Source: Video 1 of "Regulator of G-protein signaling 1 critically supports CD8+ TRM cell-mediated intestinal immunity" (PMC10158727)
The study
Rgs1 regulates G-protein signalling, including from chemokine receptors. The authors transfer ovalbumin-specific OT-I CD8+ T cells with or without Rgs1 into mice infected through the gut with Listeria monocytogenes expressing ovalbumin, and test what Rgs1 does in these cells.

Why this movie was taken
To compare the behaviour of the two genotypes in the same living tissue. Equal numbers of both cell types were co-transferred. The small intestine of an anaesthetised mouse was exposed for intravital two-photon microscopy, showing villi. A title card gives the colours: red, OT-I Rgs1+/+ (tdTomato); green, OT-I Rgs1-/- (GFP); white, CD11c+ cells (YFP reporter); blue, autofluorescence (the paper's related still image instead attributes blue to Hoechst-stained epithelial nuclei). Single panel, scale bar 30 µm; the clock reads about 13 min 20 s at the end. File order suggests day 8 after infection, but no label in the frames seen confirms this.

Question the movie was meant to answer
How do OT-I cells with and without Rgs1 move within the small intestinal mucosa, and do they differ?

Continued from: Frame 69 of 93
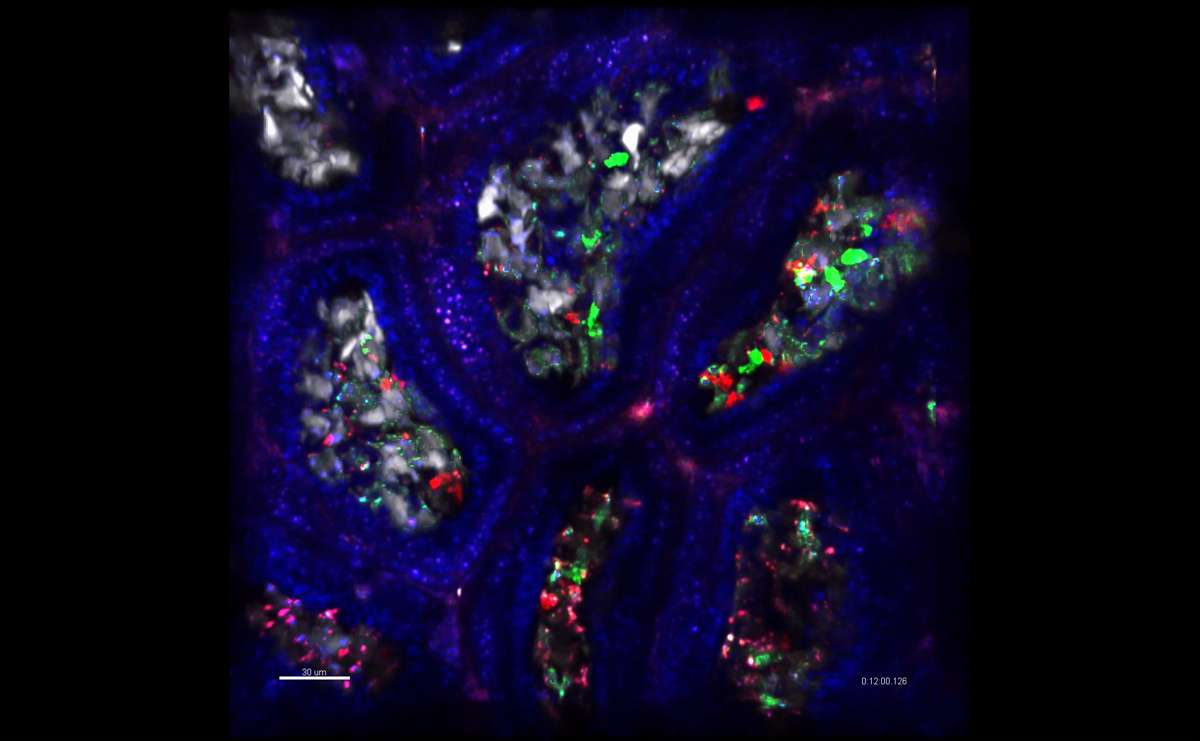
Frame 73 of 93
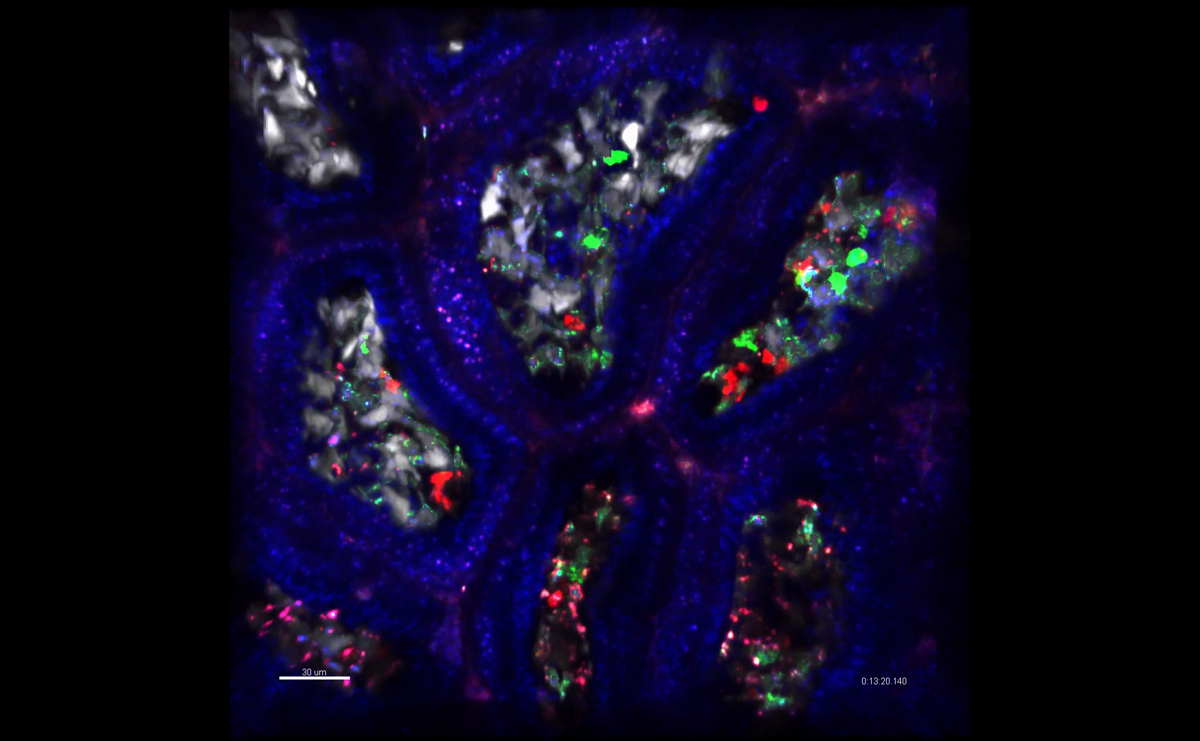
Behaviour diverges even within one genotype: of the two Rgs1-/- cells that met on the straight path in the large villus, one keeps crawling while the other probes on the spot. The lower cell compacts and continues along the path, covering about 16 µm in a minute, then fades to fragments at the core's end, probably by leaving the optical plane. Its sustained direction supports guidance by a vessel wall or stromal fibres. The upper cell spreads ragged protrusions and gathers up again with almost no net travel.

In the crowded villus, an Rgs1-/- cell repeatedly touches an Rgs1+/+ neighbour and then draws about 8 µm away while that neighbour stays put. Several other Rgs1+/+ cells reshape in place, and one remains rounded just beyond the large core's tip, perhaps within the epithelium.

In these last 80 s the only long run is by an Rgs1-/- cell, but one cell in so short a time does not show a genotype difference, since Rgs1+/+ cells ran as fast earlier and cells of both genotypes are now held still. Whether Rgs1 changes average motility needs three-dimensional tracking of many cells. An effect on long-term accumulation or retention would not be tested over these minutes.

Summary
OT-I CD8+ T cells of both genotypes occupy villus lamina propria among CD11c+ cells, with few in the epithelium. Gαi-coupled chemokine receptors probably contribute to their crawling, and Rgs1 normally switches that signal off sooner; adhesion or antigen could hold cells still. This movie shows the behaviour but not these signals.

From 0:00 to 3:00 an Rgs1+/+ cell travelled almost 30 µm into a CD11c+ cluster and Rgs1-/- cells crossed to, then ran along, a line just inside the lamina propria border, while other cells of both genotypes stayed put. By 6:00 both genotypes mostly probed in place. By 9:00 Rgs1-/- cells in the large villus were moving again, and Rgs1+/+ cells stretched around the crowded villus's tip. By 12:00 two Rgs1-/- cells had met and separated along the line. By 13:20 one had travelled on and faded from view, while the other reshaped on the spot. The villi barely shifted apart from jerks of up to about 4 µm between 9:40 and 11:00, so the long runs are cell movements rather than gut motion. Stop-and-go behaviour was shared, and cells often entered or left the optical plane.

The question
The movie answers this partly. It clearly shows that both genotypes crawl, pause and reshape in the mucosa. Rgs1+/+ crawling is clearest in frames 33 to 42, Rgs1-/- crawling in frames 33 to 42 and again from 51 to 73, and arrest in both throughout. Over about a minute the fastest runs are alike, near 16 µm/min for Rgs1+/+ and 12–16 µm/min for Rgs1-/-, but these are single cells.

I see no consistent genotype difference, yet a modest one in mean speed, straightness or arrest could be missed. A stationary autofluorescent spot gives an apparent 3–5 µm/min from jitter alone, so slow crawling cannot be separated from arrest by step speed. Few cells, lost paths and one field prevent a firm conclusion. A companion movie with stained nuclei likewise shows cells of both genotypes moving and reshaping. Three-dimensional tracks from several mice are needed. Accumulation or long-term retention is not tested here.

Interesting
First, Rgs1-/- cells repeatedly used one straight path in the large villus (frames 38–43 and 57–73). A vessel wall or stromal fibres may guide them. Confidence is moderate that a path exists and low about its identity. Labelling vessels, lymphatics and collagen while tracking both genotypes would test this.

Second, an Rgs1-/- cell stayed beside one bright CD11c+ cell through 13 min 20 s, changing shape but ending within about 5 µm of its start. Two Rgs1-/- cells in the crowded villus, without such a bright neighbour, were held as long, and so was a rounded Rgs1+/+ cell beyond the large core's tip. Antigen recognition, adhesion or chance confinement could explain these, and a bright CD11c+ partner is not required. Confidence is high for persistence and low for cause. Calcium or Nur77 reporters, MHC class I or integrin blockade, and swapped fluorophores would help.

Third, villi differ greatly: one holds many OT-I cells of both genotypes, while some CD11c+-rich cores hold few. Local infection, entry or retention could explain this, so CD11c+ density alone probably does not set T-cell number. Confidence is moderate, because one plane misses cells. Whole-villus imaging with stained Listeria, antigen and chemokines would test it.

